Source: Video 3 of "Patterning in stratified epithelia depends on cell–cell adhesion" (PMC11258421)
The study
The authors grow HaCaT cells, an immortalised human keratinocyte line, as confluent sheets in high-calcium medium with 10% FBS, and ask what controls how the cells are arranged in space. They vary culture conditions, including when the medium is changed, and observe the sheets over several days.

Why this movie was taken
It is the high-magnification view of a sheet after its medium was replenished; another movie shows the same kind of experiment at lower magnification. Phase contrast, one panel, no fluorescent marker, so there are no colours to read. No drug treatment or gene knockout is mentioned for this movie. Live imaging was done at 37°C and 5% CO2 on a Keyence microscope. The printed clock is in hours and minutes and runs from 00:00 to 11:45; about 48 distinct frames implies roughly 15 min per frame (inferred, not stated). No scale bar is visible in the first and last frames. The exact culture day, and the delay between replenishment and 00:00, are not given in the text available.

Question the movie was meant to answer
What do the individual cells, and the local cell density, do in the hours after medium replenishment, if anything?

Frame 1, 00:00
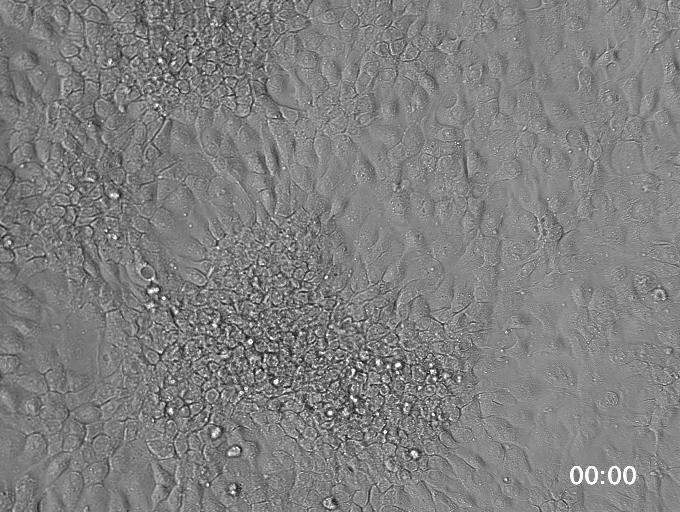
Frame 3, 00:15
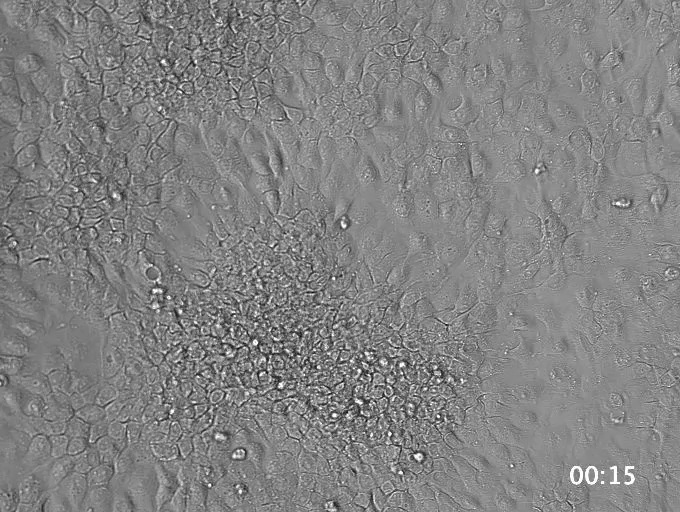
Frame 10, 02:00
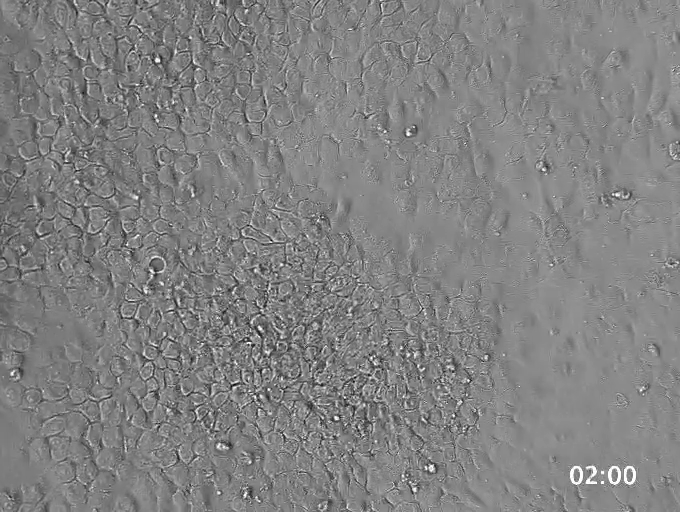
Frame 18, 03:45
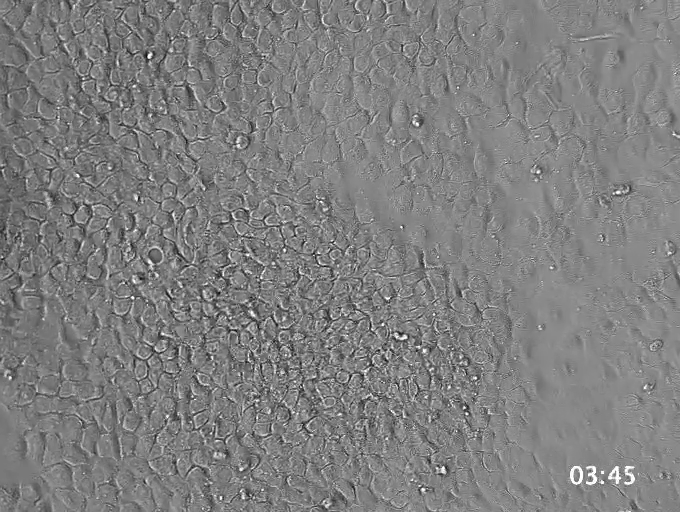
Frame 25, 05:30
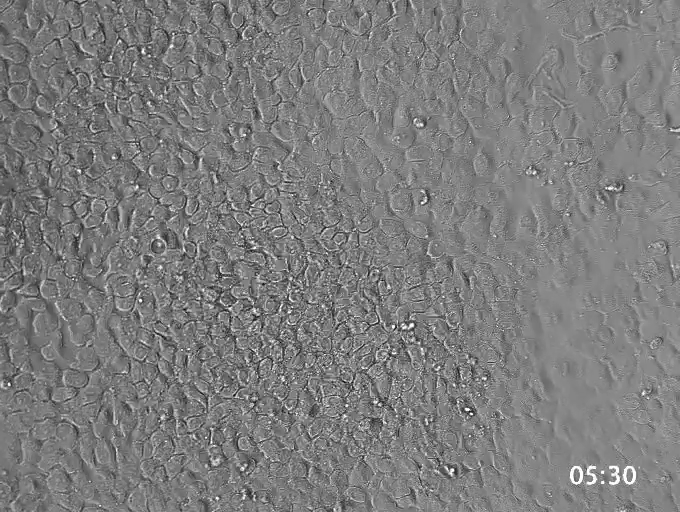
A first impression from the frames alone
A strongly patchy confluent keratinocyte sheet evens out its density within about 12 h without opening gaps, so the crowded pattern is reversible. Seen: at 00:00 tight granular patches sit beside broad, faint cells. The patches loosen visibly by 01:15 and by 11:45 most of the field is a mosaic of similar polygons. Earlier measurements give roughly a doubling of central patch area and a loss of about a quarter to a third of flat territory. Cells in a mature, high-calcium confluent sheet might be expected to be jammed. Inference: the patches are an actively held, reversible state rather than fixed colonies or lineage clusters, and something in the medium sets whether crowding or evenness is stable. The movie alone has no unfed control; the study's companion recordings point to serum.

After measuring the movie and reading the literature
Fed skin-cell sheets spread out crowded patches
In all three filmed fields given fresh serum-containing medium, skin cells flowed out of crowded patches into sparse areas over about half a day, which the paper already reports, and in the two fields filmed longer they then partly flowed back to the same places.

What is missing comes first: cells were not counted with a nuclear label, gaps were judged by eye, and each control is a single field.

The question was whether a patchy HaCaT sheet really levels after feeding or only looks smoother. It levels, in 3 of 3 serum-fed fields. In the main movie local texture contrast halves over 11:45, and motion confirms it: 2 of 2 outlined patches expand (x1.7 to x2.3) and 4 of 4 flat areas shrink (to 0.59-0.75) as cells stream outward. This is not what defocus would do. It is neither smooth nor complete: contrast first rises, the upper patch stops expanding after 3.75 h, one flat wedge partly recovers, and the old patch still has the smaller cells at the end.

Serum is the best-supported trigger. V2 and the FBS+ half of V4 show strong divergence in 12 h (SD about 0.15); the one serum-free field (0.023) and the one late unfed field (0.028) do not. The V2 and V4 fields were probably filmed in one session, and a darkness-based map shows the effect poorly in V4 FBS+. The serum component and the role of adhesion are untested in these movies; the paper tests adhesion by nuclear staining (Fig 3).

The paper already says all this. It states that cells migrated from high- to low-density areas after medium change and that the pattern re-formed, citing this movie, prints it as Fig S4D, plots loss and recovery of the pattern (Fig 1F), and tests serum (Fig 2G-I). Single-cell clones also form patches. The nearest outside papers, PMC6131553 and PMC9371707, describe serum-triggered flow of quiescent HaCaT sheets.

One inference by the reader needs narrowing: reversible does not mean placeless. In 2 of 2 fed fields followed to 38 h, flow turned round at 10-15 h and cells converged on the former patches. With windows fixed beforehand, 0-7 h and post-20 h maps correlate at -0.83 and -0.74, against -0.03 without serum and -0.23 to +0.42 in unfed windows. Points undo 55% and 71% of their path. Two-hour blocks around the focus step go the other way, and those between 10 and 18 h are weak in V2. I did not find this stated in the text read, though circles in Figs S4B and S6B hint at it. Why sites are reused is untested: leftover density, elastic recoil and substrate marks all remain open.

Verdict: observation confirmed, mechanism largely right, already in the source paper; site return is a modest lead from two fields.

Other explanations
1) Focus, illumination or height only (0.04). For: drift in the main movie, large brightness/focus step near 19 h in V2 and V4. Against: outlines move oppositely in patches and flats, with no such step in the first 12 h.
2) Feeding in general rather than serum (0.05). Against: 1 of 1 serum-free change does not level; paper Fig 2G-I.
3) Spontaneous levelling (0.02). Against: unfed V1 builds patches and keeps them.
4) Division filling the flats (0.05 as main cause). Against: flow direction and patch expansion. Divisions not counted here; first mitoses 25-30 h after serum in PMC6131553.
5) Loss of patch cells by shedding (0.05 as main cause; may contribute). Shed bodies are visible and were not counted; outward displacement around the patch argues against it as the main cause.

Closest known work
PMC11258421 (source, opened): same finding, same movie; nothing is left new in the levelling, its serum dependence or the reappearance. Left: flow measurement and site return.
PMC6131553 (opened): serum-starved confluent HaCaT re-stimulated with serum shows a burst of collective migration, EGFR dependent. Same trigger and cell line; millimetre streams, and the passages read do not report patch relaxation or return.
PMC9371707 (opened): quiescent HaCaT sheets fluidise on serum, density moves toward the well centre; elastic active-gel model, late flattening only in simulation. The passages read do not report return to former sites.
PMC12866692 (abstract opening only): EGF-induced flocking of quiescent HaCaT.

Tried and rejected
Phase darkness as density: start and end maps correlate 0.72-0.92 in every movie, even V1 which began without patches, so it mostly shows fixed illumination. Texture CV alone as density: rejected because of drift; outlines used instead. Automatic cell counting: not attempted, borders too unclear. Turning point chosen at the signal maximum biases toward anticorrelation; repeated with fixed windows. The same turning-point procedure on unfed V1 found no turn in 3 of 4 windows and r=-0.12 in the other. 'Placeless' reading of reversibility: came out against the data in 2 of 2 fields. Times in V2/V4 flow analyses omit duplicate frames, so they may run up to about 2-3 h early by the end.

